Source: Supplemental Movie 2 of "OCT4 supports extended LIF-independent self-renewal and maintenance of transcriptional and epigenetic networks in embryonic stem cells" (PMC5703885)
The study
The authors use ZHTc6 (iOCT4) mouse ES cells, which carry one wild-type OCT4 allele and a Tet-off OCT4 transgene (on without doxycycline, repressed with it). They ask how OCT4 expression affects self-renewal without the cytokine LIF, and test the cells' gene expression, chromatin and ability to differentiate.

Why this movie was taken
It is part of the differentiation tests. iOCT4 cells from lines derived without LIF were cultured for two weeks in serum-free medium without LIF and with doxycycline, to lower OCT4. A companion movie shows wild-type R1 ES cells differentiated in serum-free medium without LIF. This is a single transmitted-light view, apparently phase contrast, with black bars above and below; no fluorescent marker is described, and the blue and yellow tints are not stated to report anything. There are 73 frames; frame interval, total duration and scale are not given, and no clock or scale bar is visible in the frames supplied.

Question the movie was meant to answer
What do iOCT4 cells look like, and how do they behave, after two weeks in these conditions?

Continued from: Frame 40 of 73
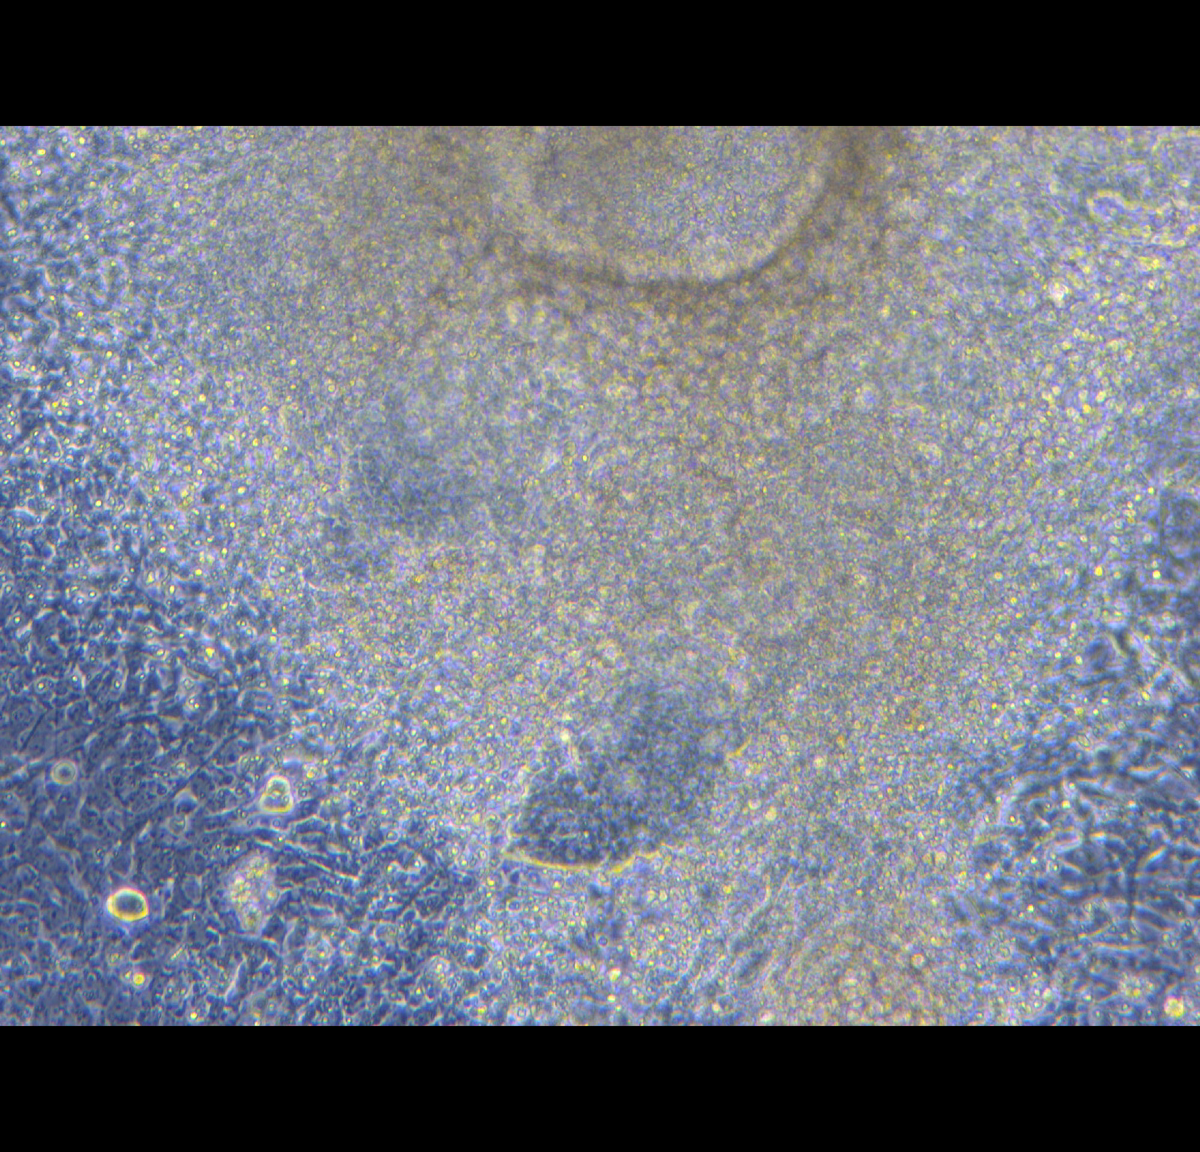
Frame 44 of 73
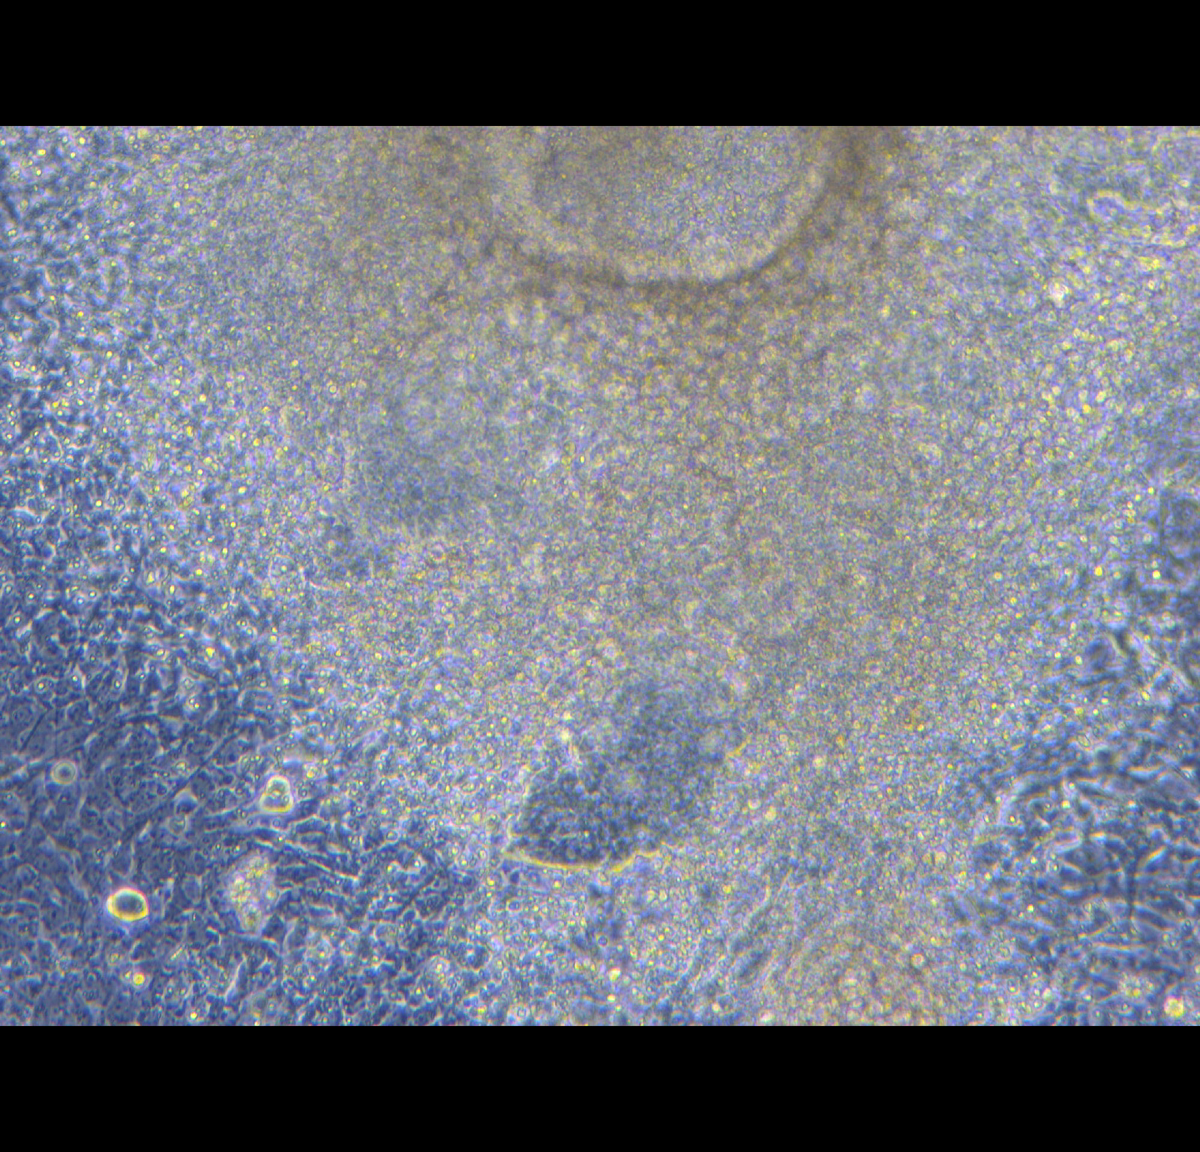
The first area contracts again, sooner than its earlier rhythm predicted. The cells hold still from frame 41 through frame 43. At frame 44 those on both sides of the darker area converge on it, as far as in earlier beats, and the dark zone pales; the sharp-edged patch closes slightly. The near flank of the rounded structure is tugged toward the pull. The second area, on the opposite flank of that structure, and the flat marginal cells stay put.

This onset comes five frames after the last, against seven or eight in the five intervals before, so the tissue's rhythm is not fixed. Beat-to-beat variability is known in ES-derived cardiomyocytes (PMC6773847). Here, pacemaker-like cells may have depolarised faster, or a second trigger site in the same area may have fired first. The second area did not contract with this beat, so the early impulse did not come from a visible pull there. Uneven frame timing remains possible, and cardiac identity is still unproven.

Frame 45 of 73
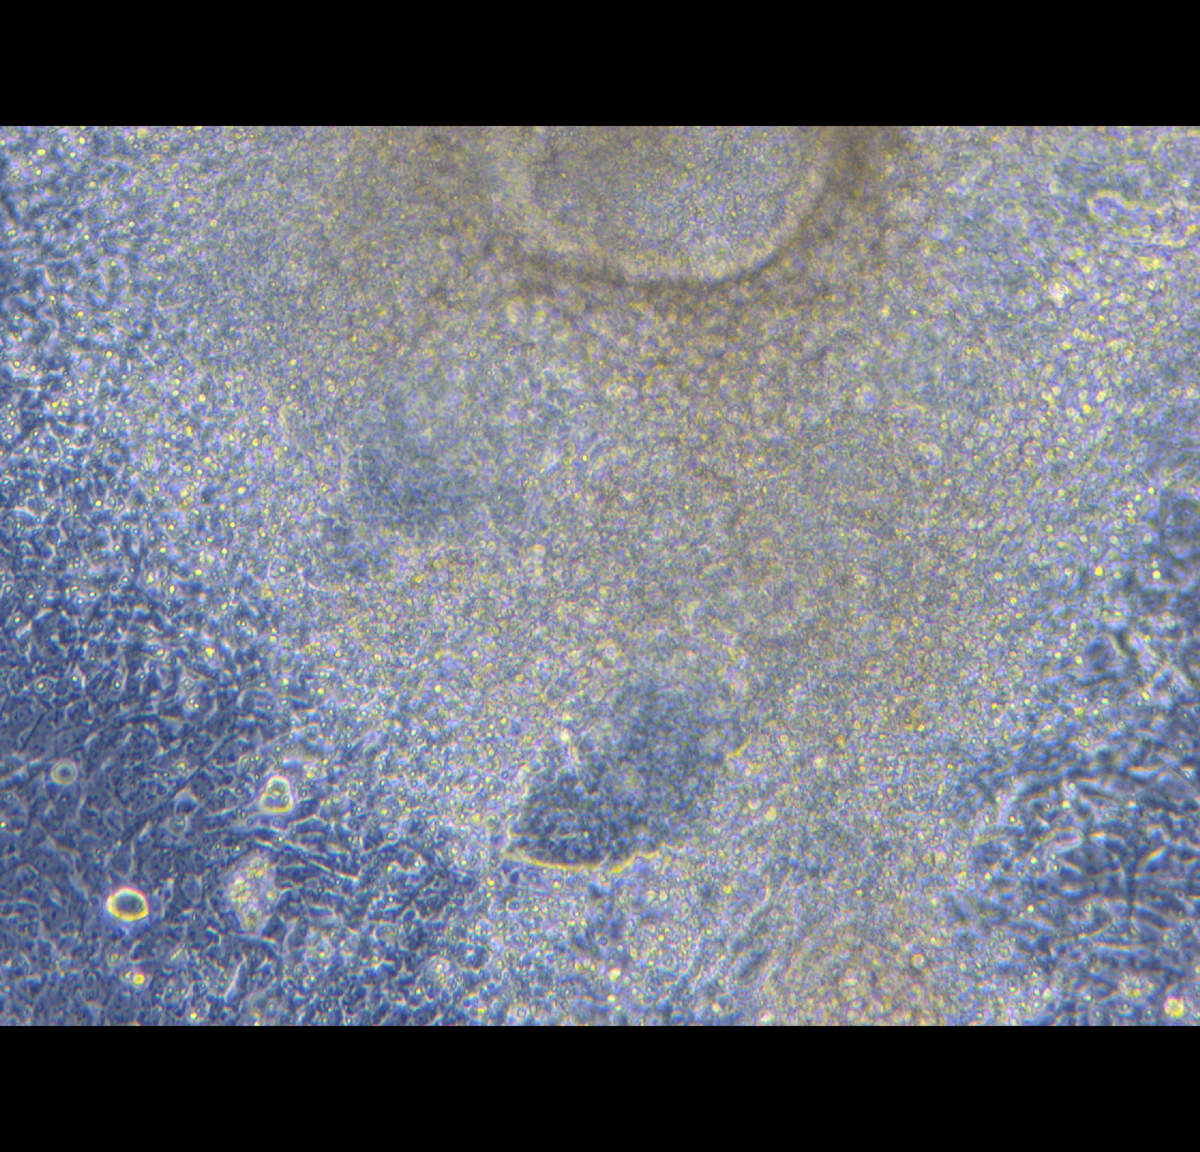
The first area relaxes within one frame step of its pull, so the early beat ends like the others. The cells around the darker area slip outward almost to rest, fine linear detail returns and the dark zone deepens, and the sharp-edged patch eases open. The rounded structure's near flank returns to its place. The second area, on the opposite flank of that structure, and the flat marginal cells hold still.

The interval between beats therefore changed without an obvious change in the pull and release. That would fit a variable trigger acting on a stable contractile group, with calcium reuptake again freeing actin from myosin. Early beats in cardiac muscle can be weaker when calcium handling has not recovered, but the cells moved as far in this beat as in the full-interval ones, so enough calcium had probably been restored. One frame per phase could still hide a small difference.

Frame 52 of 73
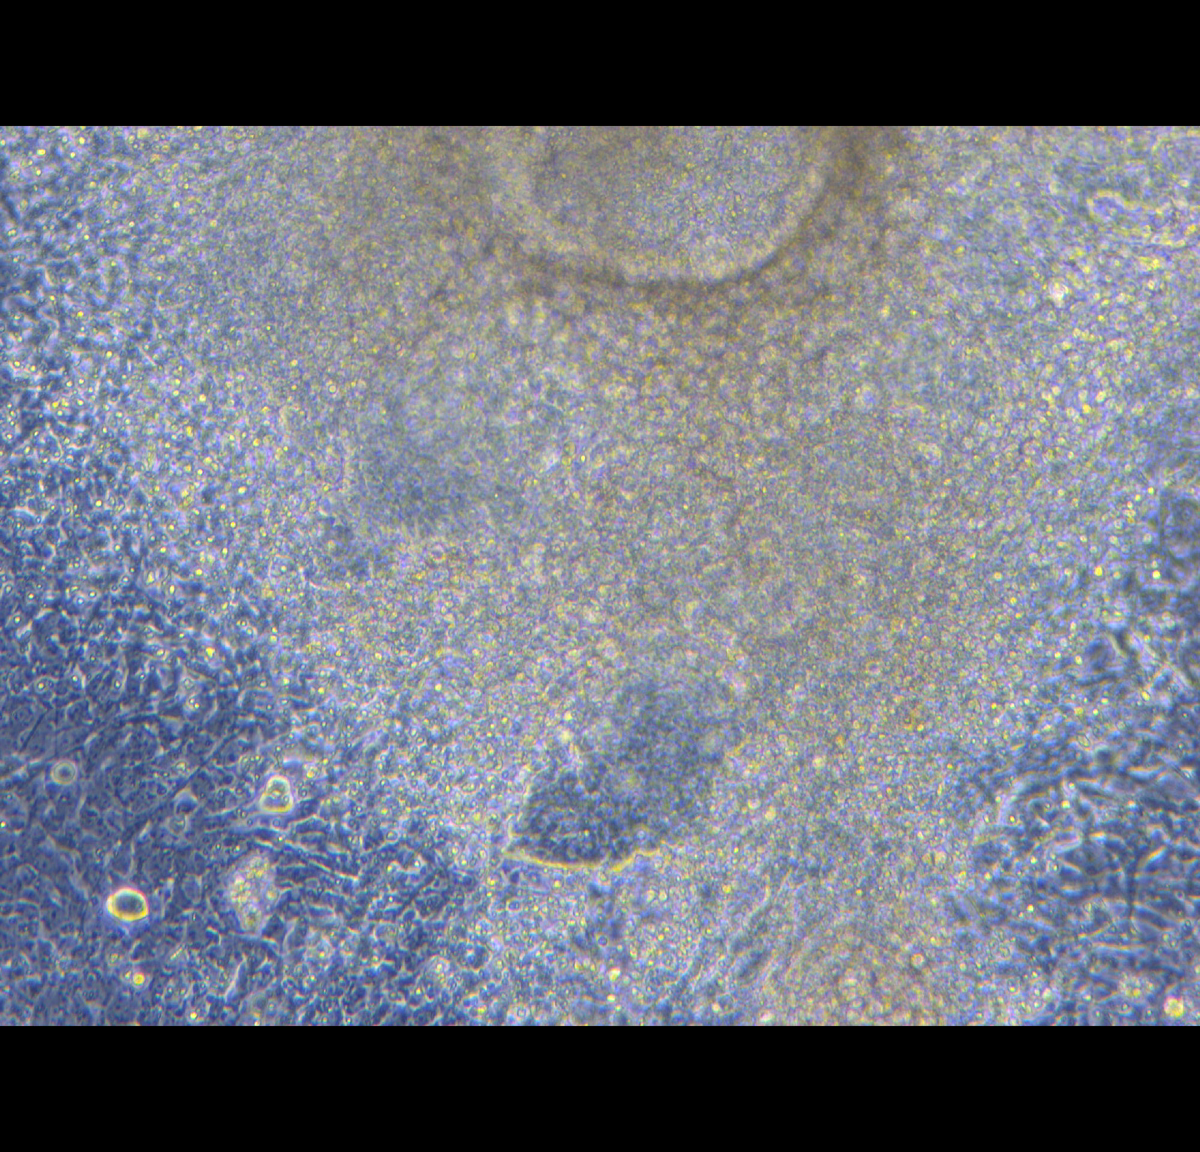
Each contracting area beats once, and the second keeps its own time. At frame 46 the multilayer on the opposite flank of the rounded structure is drawn in from the outer margin, further than before, while the darker area rests; it recoils through frames 47 and 48. The first area then holds still until frame 52, when cells on both sides of the darker area converge on it. The sharp-edged patch closes more strongly than in its last few beats: its lower edge, outer edge and the short pale edge on its deeper side all move inward.

The second area's full pulls are now 13, 14 and 14 frames apart, so the first area's early beat at frame 44 did not shift its clock, which favours a separate pacemaker. In the first area a full eight-frame interval follows the short five-frame one, as expected if an early trigger resets a pacemaker that must depolarise afresh. Coarse sampling cannot firmly exclude an undisturbed one. Two independently paced groups of cardiomyocytes remain the best explanation, without marker proof.

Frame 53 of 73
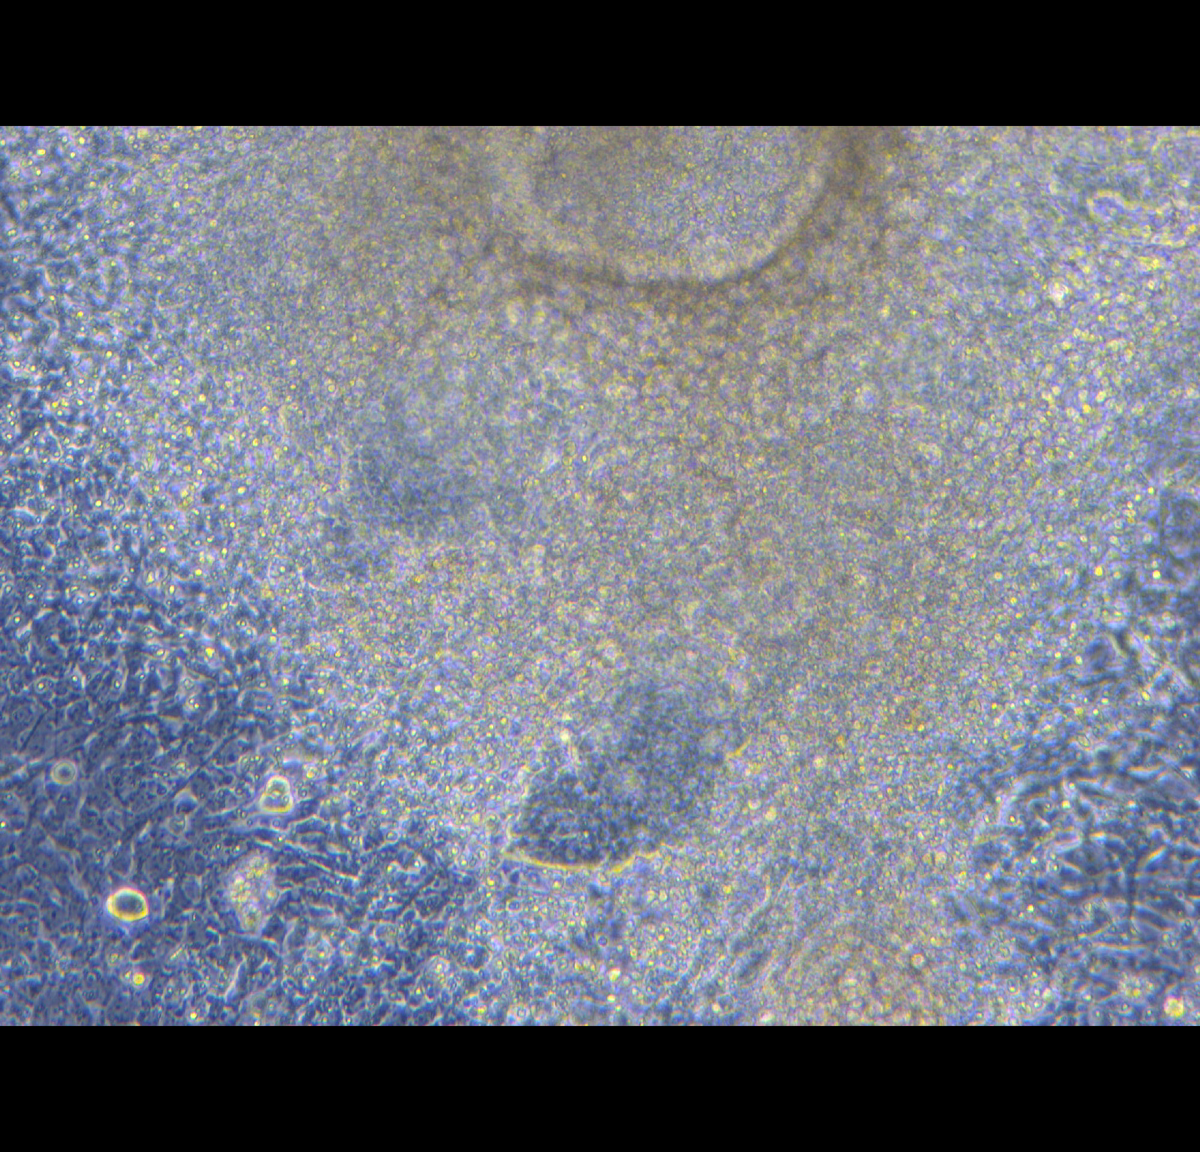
The first area relaxes within one frame step of its pull, and the release reaches both of its foci. The cells around the darker area slip outward, fine linear detail returns and the dark zone deepens. At the sharp-edged patch, the short pale edge on the deeper side moves back and clears, and the lower and outer edges also ease outward. The second area, on the opposite flank of the rounded structure, and the flat marginal cells hold still.

The patch opens on all these sides at once, so it had been shortening toward its own middle, and it is probably muscle in its own right and not tissue dragged by its neighbours. Its contraction ahead of the darker area at frame 9 points the same way. Both foci recover within the same frame step, which would fit a trigger passed rapidly between coupled cardiomyocytes, with calcium then falling in each. The tissue between them, stretched during the pull, would help draw them apart again.

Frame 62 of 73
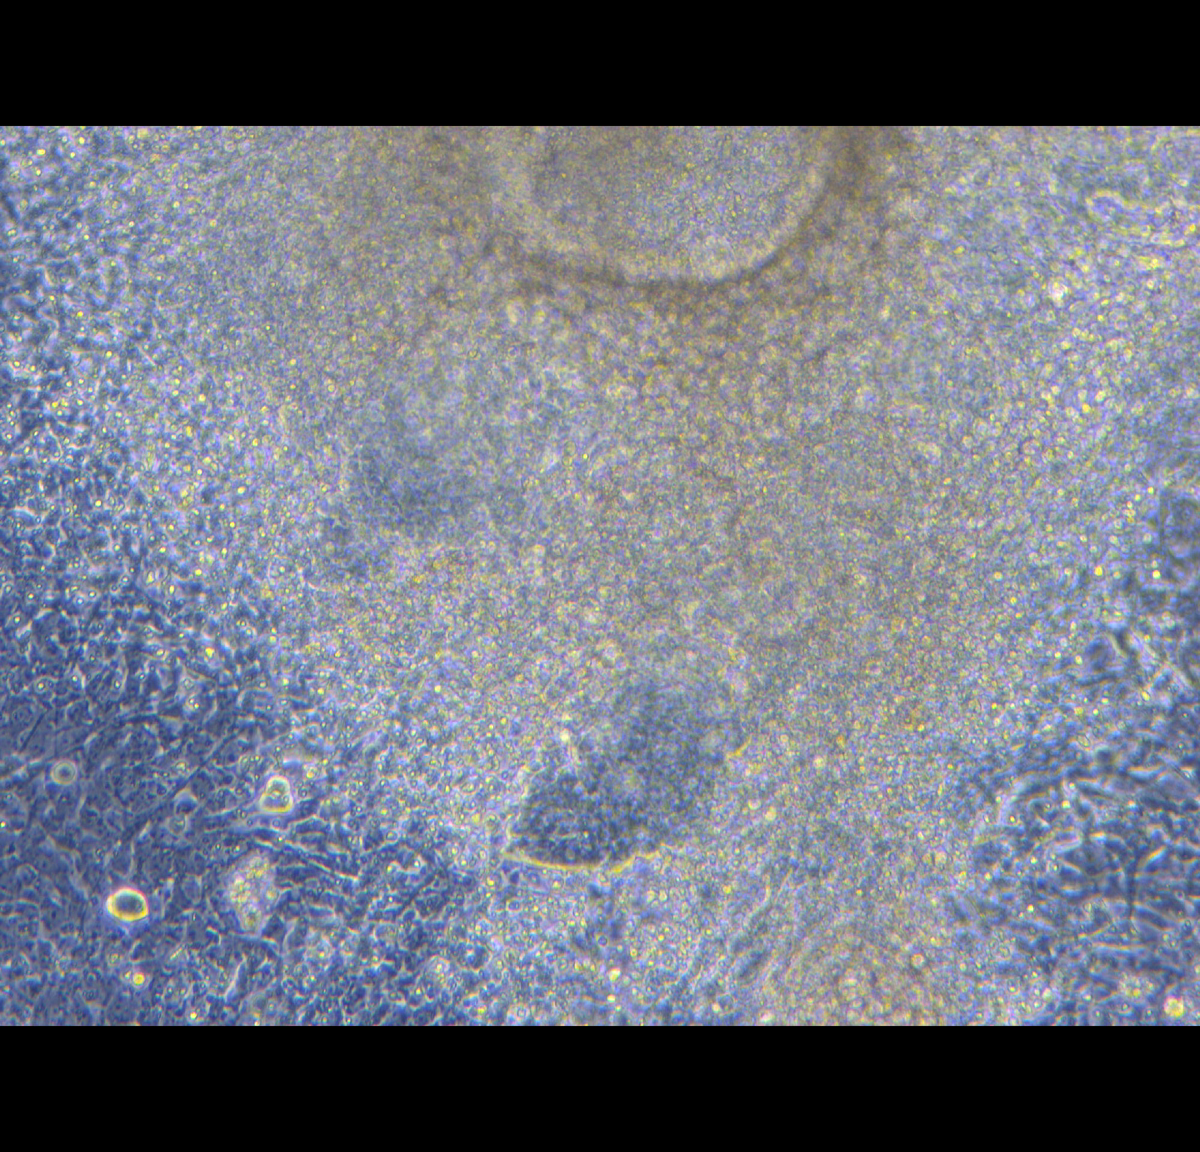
Both contracting areas beat once more, one after the other. The first area rests through frame 58. At frame 59 cells on both sides of the darker area converge on it, the dark zone pales and the sharp-edged patch closes inward, and by frame 60 nearly all of this has recoiled. At frame 61 the second area, on the opposite flank of the rounded structure, is drawn in strongly from the outer margin while the first rests. By frame 62 it has mostly slid back.

The first area's onset is seven frames after its last, the usual spacing. The second area's full pulls are now 13, 14, 14 and 15 frames apart, about half the rate. Its cells moved further here and at frame 46 than earlier, but a frame can catch a brief pull at different moments, so stronger contraction is not established. If these are cardiomyocytes, each group depolarises from its own pacemaker-like cells, and calcium is cleared while matrix and neighbours restore the shape. The darker area's resting shape still matches frame 53, so no lasting deformation is evident. Cardiac identity is inferred from behaviour.

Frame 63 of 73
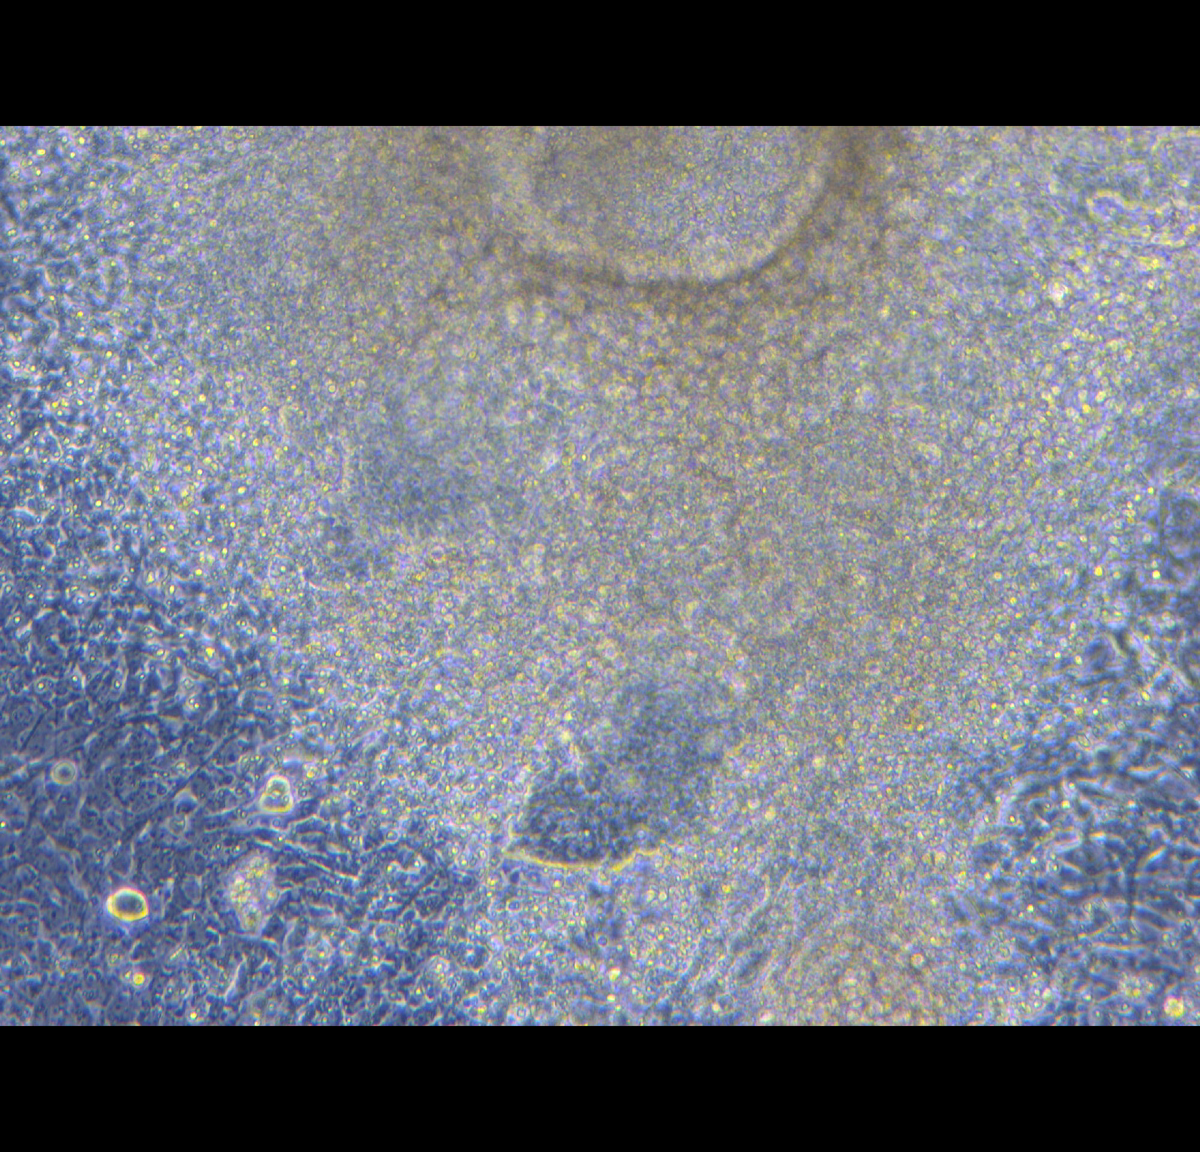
The first area contracts for a tenth time, and early again. Within this single frame step, cells on both sides of the darker area converge on it and the dark zone pales. The sharp-edged patch closes more strongly than in most earlier beats: its lower and outer edges and the short pale edge on its deeper side all move inward. The second area, on the opposite flank of the rounded structure, finishes its recoil, and the flat marginal cells stay put.

The beat follows the one at frame 59 by only four frames, the shortest interval so far and the second clearly short one after frame 44. Pacing is therefore recurrently uneven, probably from variable pacemaker depolarisation or a competing trigger site. The cells around the darker area move about a quarter to a half less than usual, while the patch moves more. Calcium stores in the darker area may not have refilled, which would weaken a cardiomyocyte's early beat. Equally, this frame may have caught the wave with the patch at its peak and the darker area not yet there, as when the patch led at frame 9.

